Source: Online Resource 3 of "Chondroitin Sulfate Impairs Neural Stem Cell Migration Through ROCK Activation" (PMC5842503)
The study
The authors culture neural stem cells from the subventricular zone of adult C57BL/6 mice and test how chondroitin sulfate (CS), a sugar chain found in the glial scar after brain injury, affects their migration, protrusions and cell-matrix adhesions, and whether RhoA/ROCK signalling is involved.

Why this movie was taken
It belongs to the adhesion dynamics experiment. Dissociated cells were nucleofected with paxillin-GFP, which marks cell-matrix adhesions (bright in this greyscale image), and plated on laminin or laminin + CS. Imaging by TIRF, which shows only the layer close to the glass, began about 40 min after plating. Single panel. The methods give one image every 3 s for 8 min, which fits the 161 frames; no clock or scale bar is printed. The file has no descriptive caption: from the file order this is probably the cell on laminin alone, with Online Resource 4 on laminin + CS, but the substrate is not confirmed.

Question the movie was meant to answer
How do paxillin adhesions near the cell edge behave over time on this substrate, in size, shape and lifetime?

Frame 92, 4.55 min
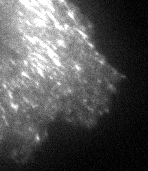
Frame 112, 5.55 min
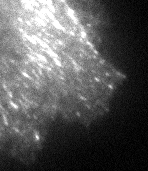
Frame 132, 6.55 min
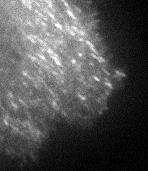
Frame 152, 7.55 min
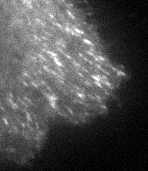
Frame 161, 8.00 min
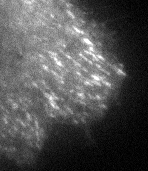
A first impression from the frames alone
A contact seems to step inward along one track in discrete hops, not by sliding or staying in place. The notes describe a contact that condensed near 4.2 min, thinned, came back as a spot and was replaced by a streak in almost the same place. Across the close-ups the brightest point seems to hold three positions in turn. The first lasts about 4.3-5.45 min, when it also grows an inward tail. The second is slightly closer to the cell body at about 5.7-6.6 min. The third is closer again, as a thin streak, from about 7.05 min to the end. A round spot beside it stays put from about 5.9 min, and the outer end of the mid-lamella streak also stays put, so stage drift or bulk cell movement is unlikely. Inference: the tail built inward along an actin bundle may seed the next contact while the outer part dissolves, giving a relay of linked contacts. On this reading, lifetimes scored per spot would miss a longer-lived track. Actin is not shown, so unrelated neighbouring contacts remain possible.

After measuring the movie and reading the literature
One contact relocates inward: one hop, one slide
In one spreading neural stem cell, one adhesion grew a tail towards the cell body, its bright point passed into that tail, and about a minute later the new bright spot moved further inward, apparently by sliding, while a neighbouring spot stayed still.

This concerns one track in one cell. The tests that would show a mechanism (actin imaging, photobleaching) cannot be run on these files, and the test for a general relay came out against it: bridged inward births were fewer than outward ones in all three paxillin movies (1 vs 5, 1 vs 3, 1 vs 2), and no other hop survived inspection.

The first reader saw a contact step inward through three positions. The kymograph confirms three dwell positions on one axis, about 9, 16 and 24 px along the track. The centroid stays within about 1.5 px of the line and a neighbouring spot moves less than 1 px, so stage drift is excluded.

The two moves differ. In the first (about 4.8-5.9 min) the outer spot fades in place while a tail grows towards the cell body, and a second bright point rises inside it with paxillin between the two. With matched models, letting the second spot move gives no better fit; it stays at 15-16.5 px from f99. This is a hop, as described. A slight sharpening of the image at f113-116 could have contributed at its end.

In the second move (about 6.65-7.45 min) the peak passes through intermediate positions, never jumping more than 1.5 px; simulated exchange between two stations always jumps further and has no intermediate frames. So this is probably a slide, which the title denied. The whole-profile fit leans the same way but its interval includes zero. The outer contact does not dissolve: a remnant lasts to the last frame and creeps about 3 px inward.

The best reading is growth of one adhesion towards the cell body, transfer of paxillin to its inner end, then sliding or treadmilling of that end. Inward movement is common: 23-29% of long tracks in three movies exceed 3 px inward, 0-1% outward. An actin track and seeding by the tail are inference. Unrelated neighbours remain a live rival.

The paper reports adhesion size and stability and does not report this; Fig. 3c samples this same cell, labelled laminin, every 2 min. The nearest work opened is PMC12642665, where centripetal growth and unbinding-convection-anchoring episodes cover the ingredients; elongation on an actin template (PMC3726642) and inward sliding (PMC2535565) are also known. What is left is their combination in one track. The speed of about 2 um/min exceeds published rates but rests on a doubtful scale bar.

The lifetime point is a caution from one example.

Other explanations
1. Relay of three discrete linked contacts (the reader's reading), about 0.12. For: three plateaus 7-8 px apart; tail tip near the later third position at f99; the two-station fit for move 2 is not significantly worse. Against: 7 intermediate frames where exchange between two stations gives none; the outer part is not lost.
2. Unrelated neighbouring contacts on the same line, about 0.17. For: no inward excess in the systematic search, and the second spot arises at a fixed place, as an independent contact would. Against: paxillin bridge, shared axis, reciprocal exchange; does not explain move 2.
3. Small local focus or height change shifting the apparent bright point in move 1, about 0.04. For: slight rise in fine contrast at f113-116. Against: the fade starts by f110 and the tail by f99; does not explain move 2.
4. Stage drift, bulk retraction, display or splice artefact, about 0.02. Against: the still neighbour; the only large jump is at f52.

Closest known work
NEAREST: PMC12642665 (passages opened; 2025 preprint). Model with experiments: nascent adhesions anchor at the outer end and grow centripetally, or go through repeated unbinding-convection-anchoring episodes that look like sliding before anchoring; disassembling adhesions backslide. Same: growth towards the cell interior, slide, arrest. Differs: the passages describe no hop of the bright focus followed by a slide in one track with a surviving outer remnant. That combination, in one track, is all that is left as new.
PMC3726642 (opened): paxillin adhesions elongate along an actin bundle template in U2OS, about 0.15 um/min. Differs: slower, lifetime about 55 min, no relocation of the focus in the passages read.
PMC2535565 (opened): adhesions slide at 0.15 um/min in REF-52 cells; nascent contacts during spreading always appeared outside the existing line. Differs: the second focus here forms inside.
PMC8007706 (opened): inward sliding, integrin displacement 0.21 (wild type) and 0.42 um/min (mutant). Differs: no hop.
PMC8610420 (opened): several paxillin adhesions along one treadmilling stress fibre in fly follicle cells. Differs: tissue; additions at the front.
PMC10325090 (opened): model of adhesion elongation under an actin fibre.
PMC3136503 (search result only, not opened): TIRF paxillin tracking in fibroblasts.

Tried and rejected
Three discrete hops: disfavoured by 7 intermediate frames in move 2 against 0 in simulated exchange, but the overall fit is not decisive. Sliding in move 1: rejected, a moving second spot adds nothing. One unmoving contact: rejected. Drift or bulk motion: rejected. Bridged inward hops as a general habit: not supported, fewer than outward ones in all three movies; the search did recover the target event at f107. A regular step length: two steps are too few to test.

